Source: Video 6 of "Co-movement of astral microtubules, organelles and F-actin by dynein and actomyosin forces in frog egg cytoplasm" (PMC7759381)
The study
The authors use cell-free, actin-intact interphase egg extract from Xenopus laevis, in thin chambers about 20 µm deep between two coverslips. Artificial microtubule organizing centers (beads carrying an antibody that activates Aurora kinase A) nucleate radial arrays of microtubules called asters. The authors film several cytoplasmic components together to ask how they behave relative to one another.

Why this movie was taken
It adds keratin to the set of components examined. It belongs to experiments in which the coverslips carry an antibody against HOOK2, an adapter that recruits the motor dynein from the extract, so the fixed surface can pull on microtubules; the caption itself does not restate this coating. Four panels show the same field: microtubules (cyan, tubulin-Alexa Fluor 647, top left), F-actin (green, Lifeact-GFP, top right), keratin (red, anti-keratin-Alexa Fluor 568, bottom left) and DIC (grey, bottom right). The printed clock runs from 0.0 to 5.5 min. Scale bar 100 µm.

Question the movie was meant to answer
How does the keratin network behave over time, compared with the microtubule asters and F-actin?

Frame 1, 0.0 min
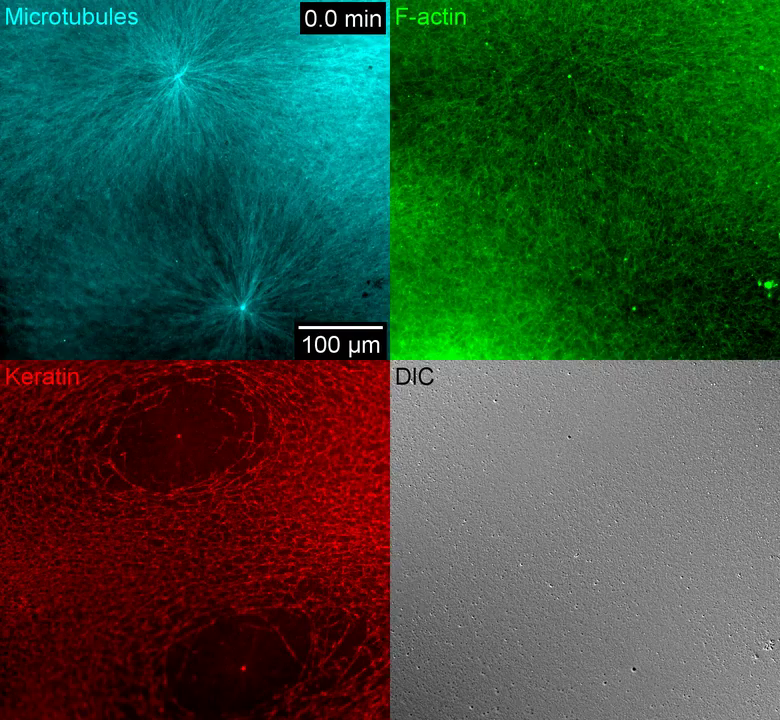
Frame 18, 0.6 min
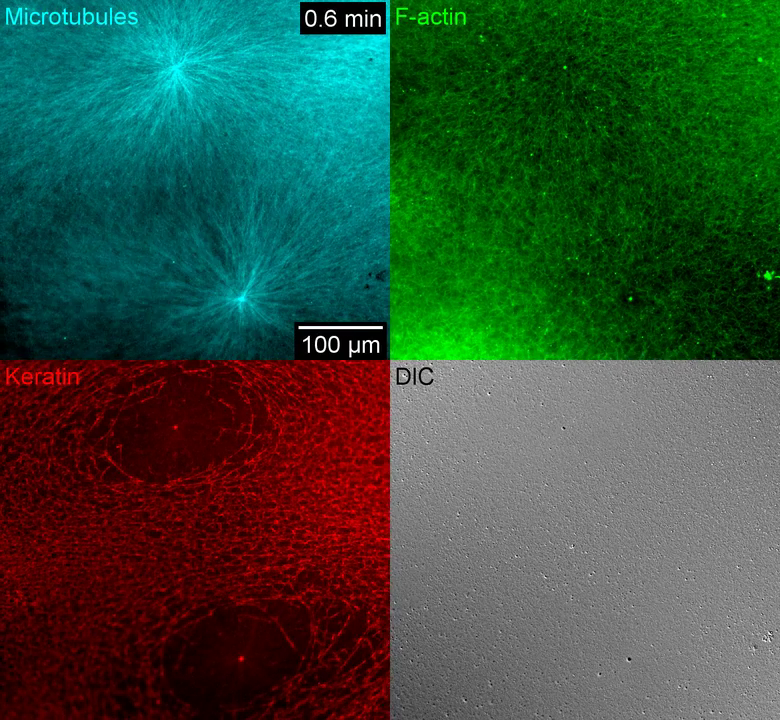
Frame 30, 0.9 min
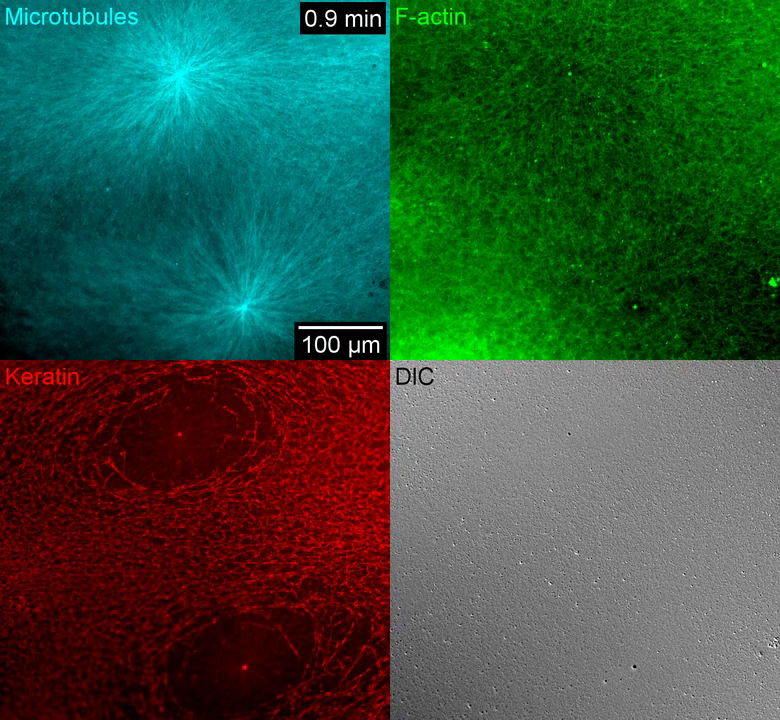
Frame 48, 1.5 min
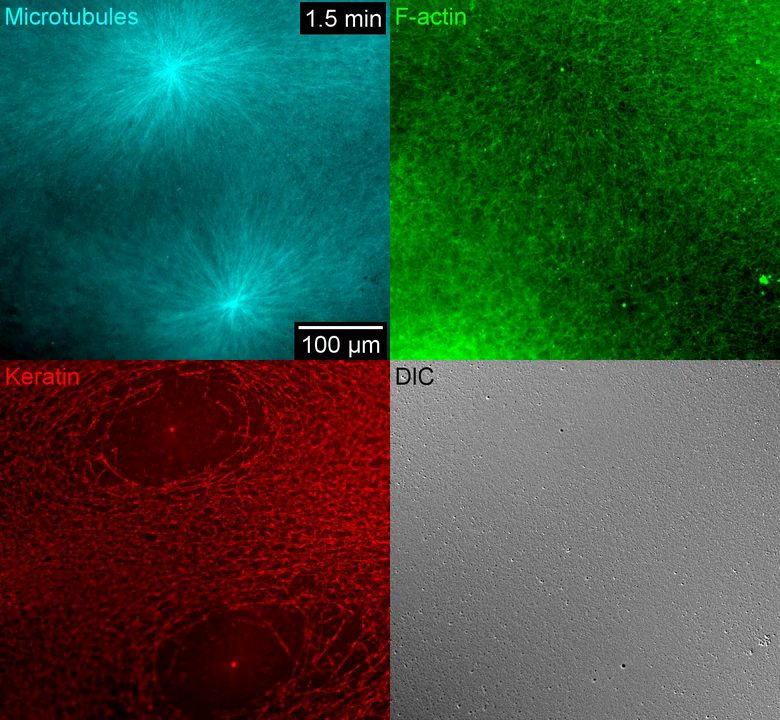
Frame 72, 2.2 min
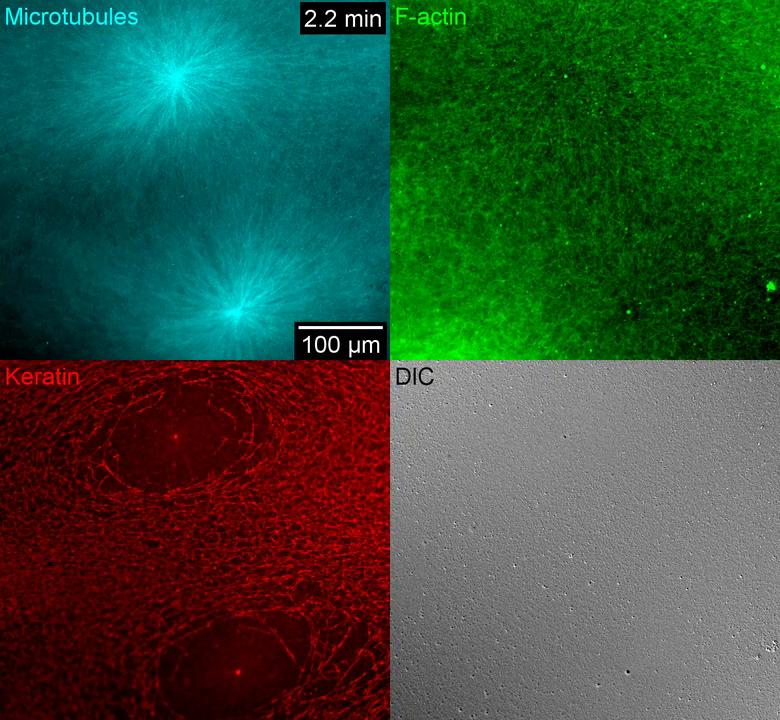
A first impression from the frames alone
Keratin is depleted around each aster center behind a rim of curved cables, with no matching F-actin hole. Seen: each bead sits in a keratin-poor zone, the upper one about 180 by 130 µm at the start, whose bordering cables run around the center and not toward it. F-actin continues through the center, dimmer but without a hole. The zones travel with their beads. Established: kinesin-1 can carry intermediate filaments toward plus ends in other cells, and phosphorylation can disassemble them. Inference: outward transport with compression at a rim, exclusion by the growing aster, or kinase-driven disassembly near the bead could each make the pattern. The asters would then sort one filament system while remaining mechanically joined to the gel.

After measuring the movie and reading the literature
Keratin-free holes surround two microtubule aster centers
In one movie of frog egg extract, the keratin network has a sharp-edged hole about 105 to 145 µm across around each of the two microtubule aster centers seen, bordered by keratin cables that curve around it and moving with the aster, while actin filaments continue through the same region; what made the holes was not filmed.

The tests that would show the cause could not be run: there is one keratin movie, it starts after the holes exist, and nothing in it inhibits a motor or a kinase. What follows is a solid observation on two asters and a guess about its origin.

The movie was made to ask whether keratin moves with asters. It does, but in 2 of 2 asters the keratin network also has a hole. Its filament-free core is 139 x 105 µm around the upper bead and at least 143 x 118 µm around the lower. Keratin texture there is 7.3 and 4.9, against 13.1 to 25.1 at control spots, while F-actin texture is the same inside and out. Just outside the edge the keratin cables run around the center (-0.45 to -0.73) while microtubules at frame 1 are radial (+0.67 or more). The first reader's observation holds.

Holes, keratin and F-actin travel with the beads, with a lag of 10-15%. This supports the reader's view that sorting and mechanical joining coexist. Mechanism is open. Rim compression failed: 0 of 48 sectors had more than 10% excess keratin. Motion of keratin alone failed: F-actin expands outward at least as fast. The upper edge did not advance; the lower one moved out about 12%. I lean to a hole opened mechanically before filming (about 40%), with local disassembly or blocked assembly by bead Aurora A close behind (about 35%). The beads carry both microtubules and kinase, so they cannot be told apart here.

Other movies carry no keratin. In Video 2 (5 of 5 positions) and Video 5 (1 of 1), F-actin is not lower near the center; in Video 9 (1 aster) its mean falls to about half at some radii although filaments remain. Figure 7A shows the same thinning. So F-actin is not wholly spared, and the claim is about filaments present or absent.

The source text says only that keratin is advected. Figures 1, 4, 5, 7 and four supplements, counting the reporting form, show no keratin. The nearest other paper opened, a 2026 preprint with the same antibody, describes keratin throughout interphase cytoplasm and at the midplane, with no hole at centrosomes in the passages read; this speaks somewhat against a general rule. Field 2019, on Aurora B and keratin, was closed and could hold the answer. One field, one antibody and artificial beads keep the claim narrow. The next test is keratin filmed from nucleation, with a second label, around natural centrosomes and kinase-inhibited beads.

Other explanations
1. Local disassembly, or failure to assemble, near the Aurora A bead (about 35%, not clearly separable from the above). For: no displaced mass at the rim, loose pieces inside; by title, Aurora B disassembles keratin and actin at the midplane (Field 2019, closed). Against: F-actin filaments persist; tangential cables and a sharp border tens of µm from the bead need something more (inference). Weakening plus recoil would combine both.

2. Keratin reassembled around an aster already present (about 15%). For: keratin disassembles in mitosis and reassembles afterwards in PMC13640693; here extract enters interphase by calcium before beads and filming. Against: nothing in this movie tests it.

3. Selective outward transport of keratin with compression at a rim (about 5%). Against: 0 of 48 sectors with rim excess, stable upper edge, no keratin-specific outward motion. Earlier transport is not excluded.

4. Crowding by ER and organelles. For: ER gathers at centers. Against: dextran exclusion is only about 10% or less within about 50 µm. Could contribute; counted under the mechanical reading.

5. Artefact: antibody access, focus or uneven light (about 5%). Against: resolved cables at the edge, two asters, control spots. One antibody only, so not closed.

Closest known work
Nearest paper opened: PMC7759381 (source). Same movie; says keratin is advected with asters. Left as new: the keratin-free core, its tangential border, and the contrast with F-actin, in 2 asters.

PMC13640693, 2026 preprint (passages opened; figures not seen): same keratin antibody in cycling extract; keratin throughout the cytoplasm in interphase, disassembled in mitosis, reorganized at the midplane. It says keratin networks were present throughout the cytoplasm, which speaks against a general hole at centrosomes, though individual filaments were not resolved there. No text found on a hole at centrosomes.

PMC6639026, Field, Pelletier and Mitchison 2019, Aurora B disassembling actin and keratin at the midplane (tried, closed; title only). It is probably the closest and its figures could show aster centers.

PMC8465277 (passages opened): says extract data on keratin are limited; cites Field 2019 and Weber and Bement 2002, the latter not found open. PMC12516129: keratin only in a reference. PMC5322469 (tried, closed).

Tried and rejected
Rim compression: 0 of 48 sectors with >10% excess; upper-rim texture is modestly above far (28 vs about 24) but not lower-rim. Hole growing with microtubule signal: upper edge steady while signal near the bead rose 182 to 228; lower edge rose about 12% while it rose 123 to 241, so the lower aster leaves this open. Keratin-only outward motion: F-actin dilates as fast or faster. Matching F-actin hole: rejected for filaments here, but mean F-actin does drop near the beads, and in Video 9 it drops to about half, so the contrast is one of filaments and degree. Rigid travel: not exact, 10-15% lag. DIC texture is lower in the holes (9.0 vs 11.9; 10.1 vs 11.4; mid-field 13.6), not explained. A keratin gap between the asters: none. Faint rays and haze in the holes may be bleed-through or soluble label. Orientation inside the hole: nearly empty pixels, not used.

